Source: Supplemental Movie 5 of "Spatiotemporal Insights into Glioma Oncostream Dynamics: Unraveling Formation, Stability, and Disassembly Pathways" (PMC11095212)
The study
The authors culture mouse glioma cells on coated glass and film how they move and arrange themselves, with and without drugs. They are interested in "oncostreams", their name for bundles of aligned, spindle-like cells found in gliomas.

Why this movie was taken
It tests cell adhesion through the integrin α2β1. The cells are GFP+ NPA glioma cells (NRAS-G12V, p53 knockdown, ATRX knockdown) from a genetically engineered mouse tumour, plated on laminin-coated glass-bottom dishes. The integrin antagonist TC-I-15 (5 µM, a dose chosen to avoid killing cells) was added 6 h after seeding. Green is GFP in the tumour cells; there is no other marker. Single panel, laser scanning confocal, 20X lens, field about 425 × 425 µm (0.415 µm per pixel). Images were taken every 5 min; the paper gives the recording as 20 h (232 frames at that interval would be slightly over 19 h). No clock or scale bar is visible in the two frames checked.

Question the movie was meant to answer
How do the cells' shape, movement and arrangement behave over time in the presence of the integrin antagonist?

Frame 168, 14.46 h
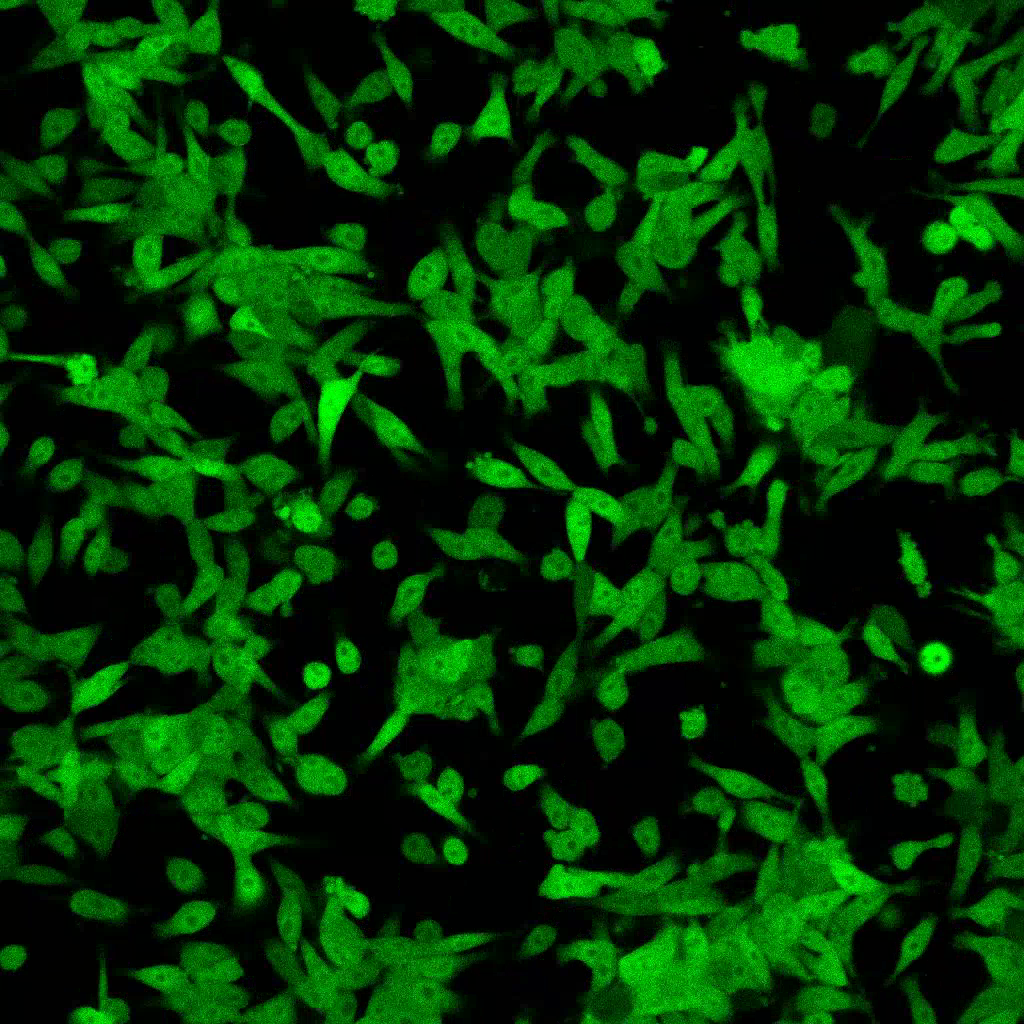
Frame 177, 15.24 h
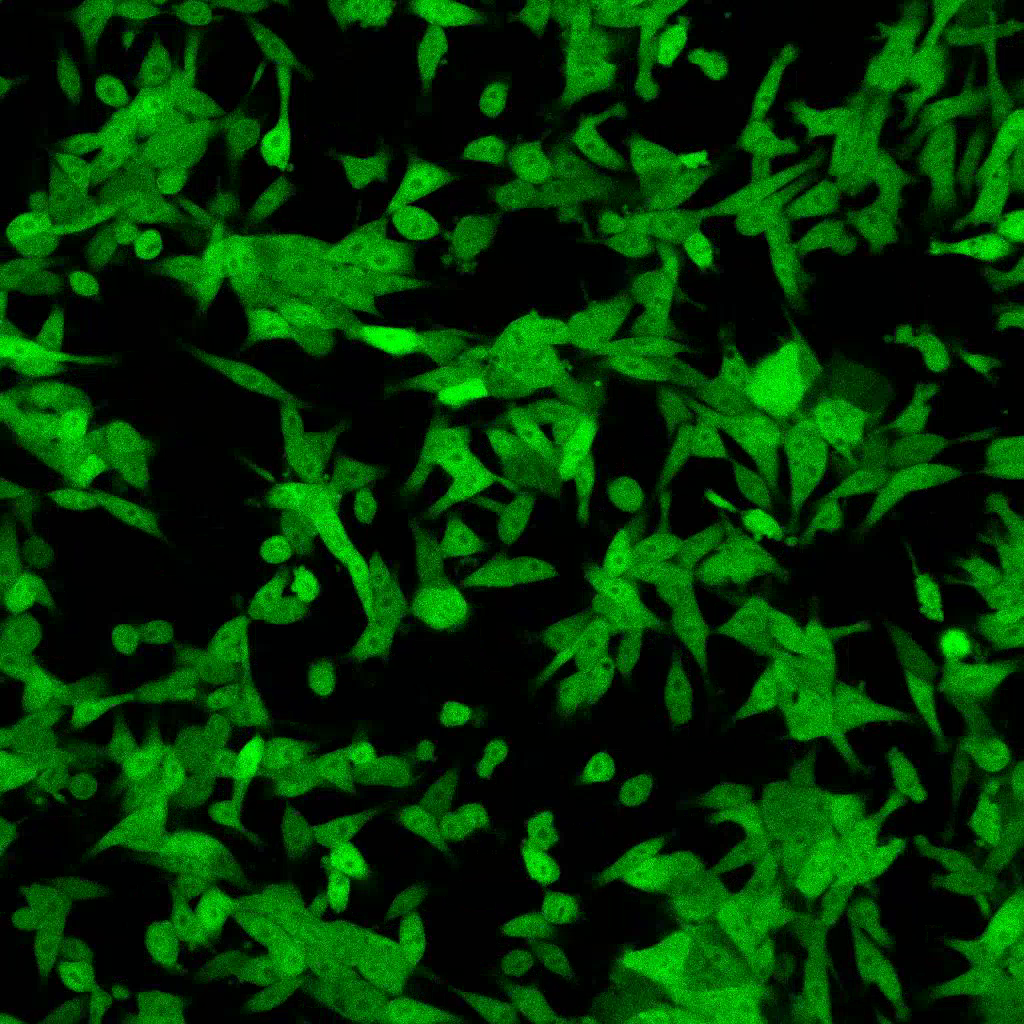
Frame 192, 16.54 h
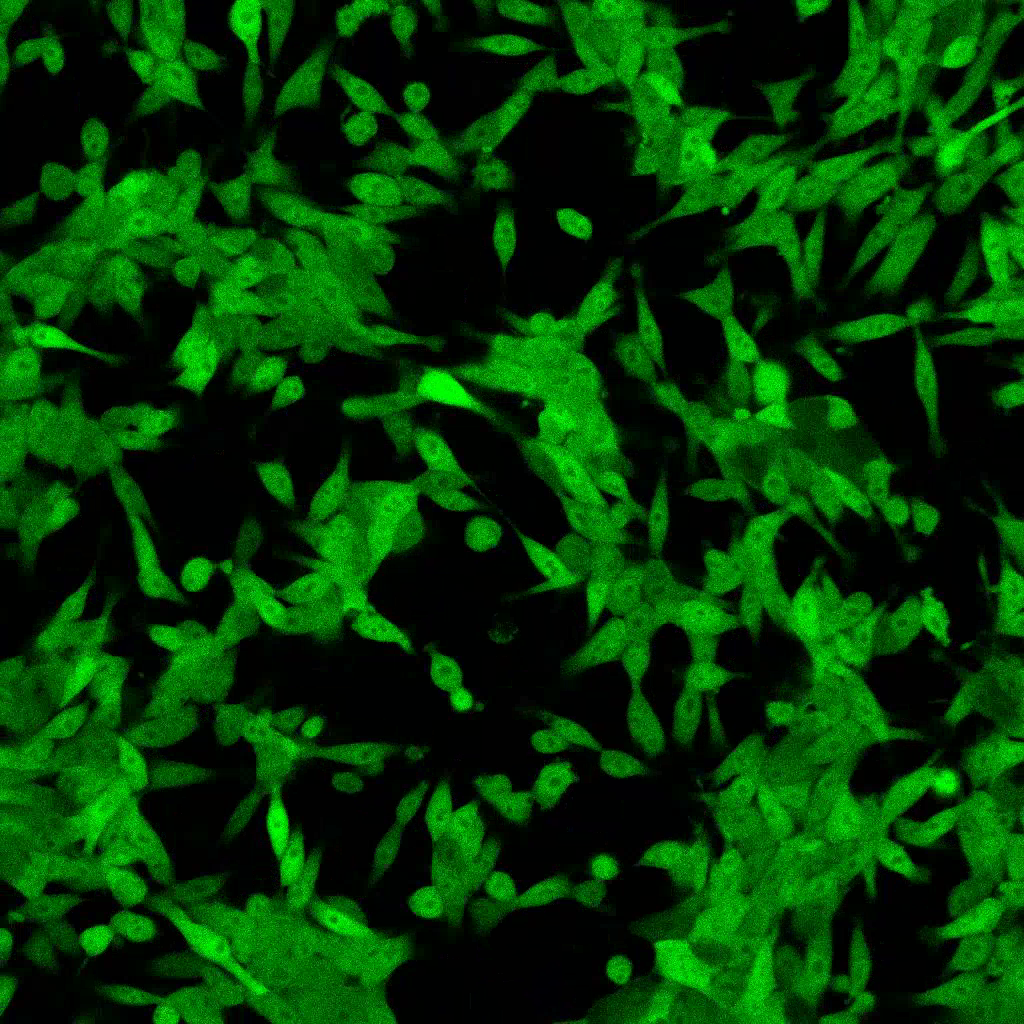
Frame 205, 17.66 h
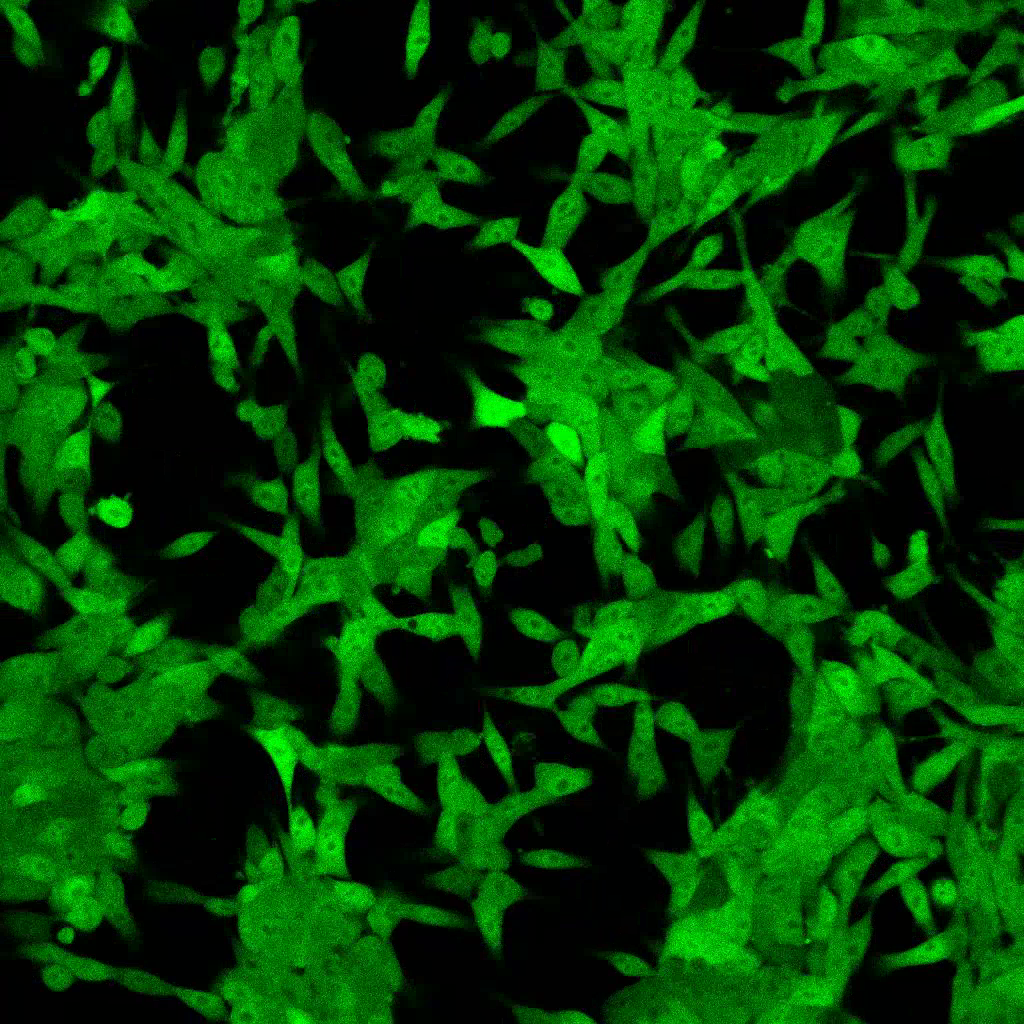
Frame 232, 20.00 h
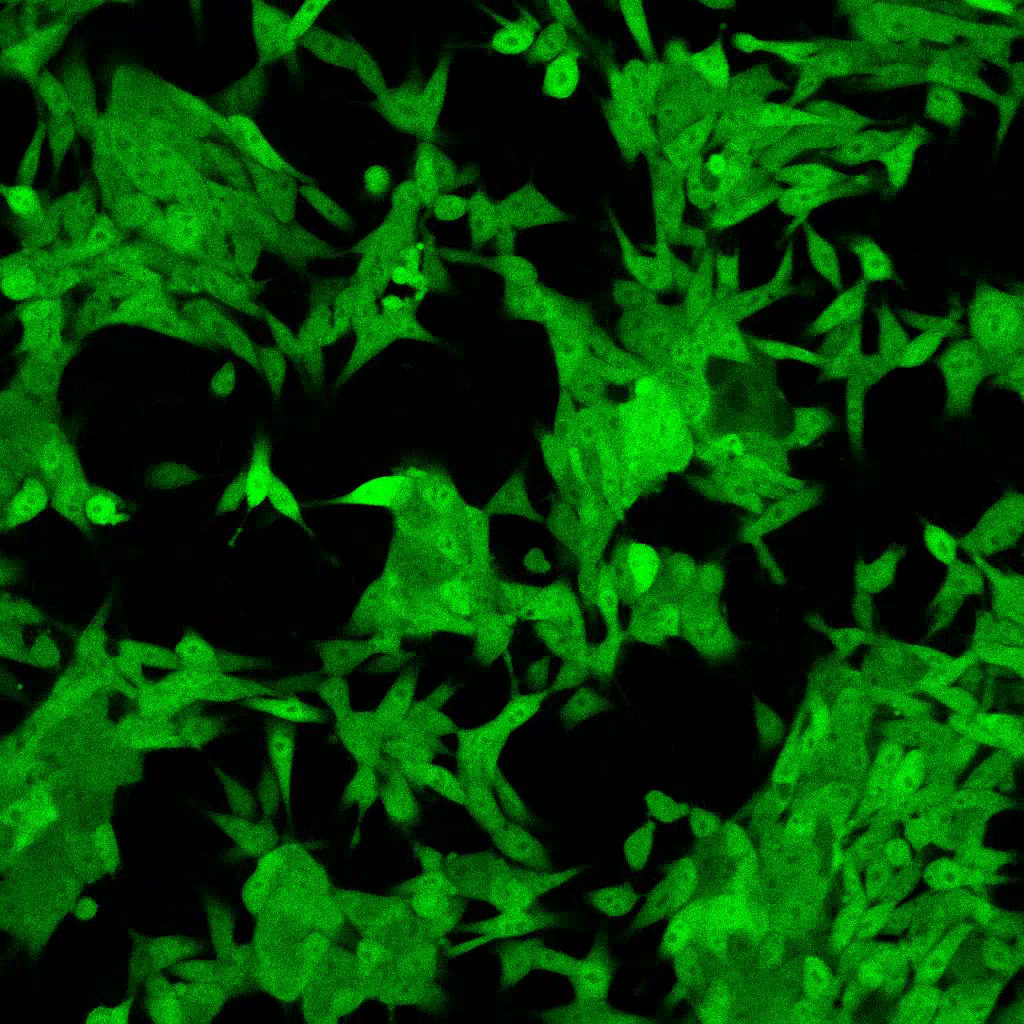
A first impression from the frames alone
Scattered crawling cells coarsen into cohesive sheets around merging, arc-edged clearings. Frames: clearings widen and merge, thin chains break and sheets thicken, while median speed falls to about 14 µm/h (earlier notes). Known: a cell layer can dewet when cohesion and contractility exceed substrate adhesion. Inference: with a laminin-binding integrin antagonised, the balance may shift that way, producing a foam-like network instead of streams. The background predicts neither the network nor this late transition. Local density and matrix patchiness are alternatives.

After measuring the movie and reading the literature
Integrin-drugged glioma cells clump, leaving growing empty patches
Late in this one drug-treated film, scattered crawling glioma cells slow down and gather into sheets around larger, longer-lasting empty areas, somewhat as undrugged cells do in one film without laminin, but nothing shows that the drug or a tearing cell layer causes it.

What cannot be tested comes first. There is one treated movie of one field, no vehicle control, and no measure of adhesion or contractility. The pattern is seen; its cause is not.

The pattern is real in 1 of 1 treated movie. For about 12 hours the cells crawl fast (median 34-43 µm/h) as a scattered, partly rounded population whose gaps open and close. From about frame 150 they slow, flatten and stick together, reaching about 13 µm/h. Between frames 172 and 232 large clearings grow from 4% to 20% of the field, thick sheet from 8% to 29%, and the length scale from 29 to 41 µm. Clearings become larger and longer-lived, but not fewer or rounder; small gaps hardly change. Arc edges are a visual impression. 

One flaw was missed: at frame 95 the field jumps by about 223 by 49 µm, so early and late frames share 42% of the area. The finding lies after it.

Dewetting begins with a layer. Here half the glass was bare and cover rises from 0.49 to 0.55. Only the last step shows slight net baring. Condensation of moving cells fits better.

Five other films were opened. In two laminin films without drug, gaps close and the median length stays at 26-28 µm through the same coverage. A third, Movie 3, does not coarsen field-wide, but single tiles reach the treated values (length 41.9 µm, patchiness 0.488), so one 425 µm field is thin evidence. Movie 8 is too dense to compare. Movie 12, with neither laminin nor drug, builds similar sheets (30→39 µm) and later islands. It differs in being patchy from lower coverage and in its clearings shrinking while the sheets form. The likeness is therefore partial: it favours weak substrate adhesion without proving it.

The drug is not established as the cause. TC-I-15 acts on collagen-binding integrins and spares α3β1 adhesion to laminin-511 even at 200 µM. A weak coat in this dish, or seeding and timing differences, explain the film about as well. Slowing alone is ordinary: untreated Movie 3 cells slow to about 11 µm/h.

The paper prints the late frames in Fig 6A, calls them disorganised swarms and pools all 20 hours; Fig S1 reports dense clusters without laminin. Hole opening and active dewetting are known in smooth muscle sheets. What is left as new is the timed late coarsening in one drug film: a new case of a known kind. A same-day vehicle dish with a checked laminin coat would decide it.

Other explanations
Weak adhesion (55%) splits into drug effect (about 18%), poor laminin coat in this dish (about 22%) and undecided (about 15%). 
Poor or patchy coat. For: likeness to Movie 12. Against: gaps turn over before frame 172 (8-frame persistence 0.27-0.37), which argues against fixed bald spots; a uniformly weak coat is not excluded. 
Density, seeding or time after seeding (25%). For: cell number for Movie 5 is not stated and imaging starts 6 h after seeding, against 18 h for the density films; untreated Movie 3 slows from 26.5-28.4 to 10.6-11.4 µm/h (Fig S3-A), so slowing is ordinary; some Movie 3 tiles are as patchy. Against: Movies 1 and 2 do not coarsen field-wide at the same coverage. 
True dewetting of a layer (8%). For: arc edges and stretched bridges by eye; the last step shows net baring. Against: coverage starts at 0.49, was never confluent, and rises. Movie 12 later loses coverage (0.59→0.38), so retraction could follow, but Movie 5 ends. 
Imaging artefact (3%). The field jump precedes the change by about 6 h. A slow focus change was not measured; it could add to apparent spreading. 
Other causes (9%), such as division or secreted matrix, untested.

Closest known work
Nearest: PMC11095212 (opened, source). Fig S1: same cells without laminin form dense clusters. Same: sheets and islands between clearings. Differs: no drug, 45 h, no measurement of clearings. Left as new: the timed late coarsening and slowing in the drug film, n = 1. 
PMC10008632 (opened): smooth muscle sheets open holes by contractility, then dewet actively into 3D clusters. Same: holes, retraction. Differs: starts from an intact or multilayer sheet; other cell type; no integrin drug. 
PMC8444087 (opened): TC-I-15 selectivity; bears on mechanism, not pattern. 
PMC7244185 (opened): same group's glioma model of flocks, streams and swarms; it states that no function of cell adhesion is included. 
PMC6212459 and PMC11908352: seen in search only.

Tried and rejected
Dewetting of a layer: not supported, coverage rises and no intact layer existed. Fewer, rounder clearings: number and solidity do not show it. Field jump as cause: about 77 frames too early. Fixed bald patches: early gap persistence low. Clearing fraction as a sole measure: high in sparse frame 1 and noisy. Drug-specific slowing: untreated Movie 3 slows too. Movie 8 as control: near-confluent. Strict sameness with Movie 12: its clearings shrink while sheets form.

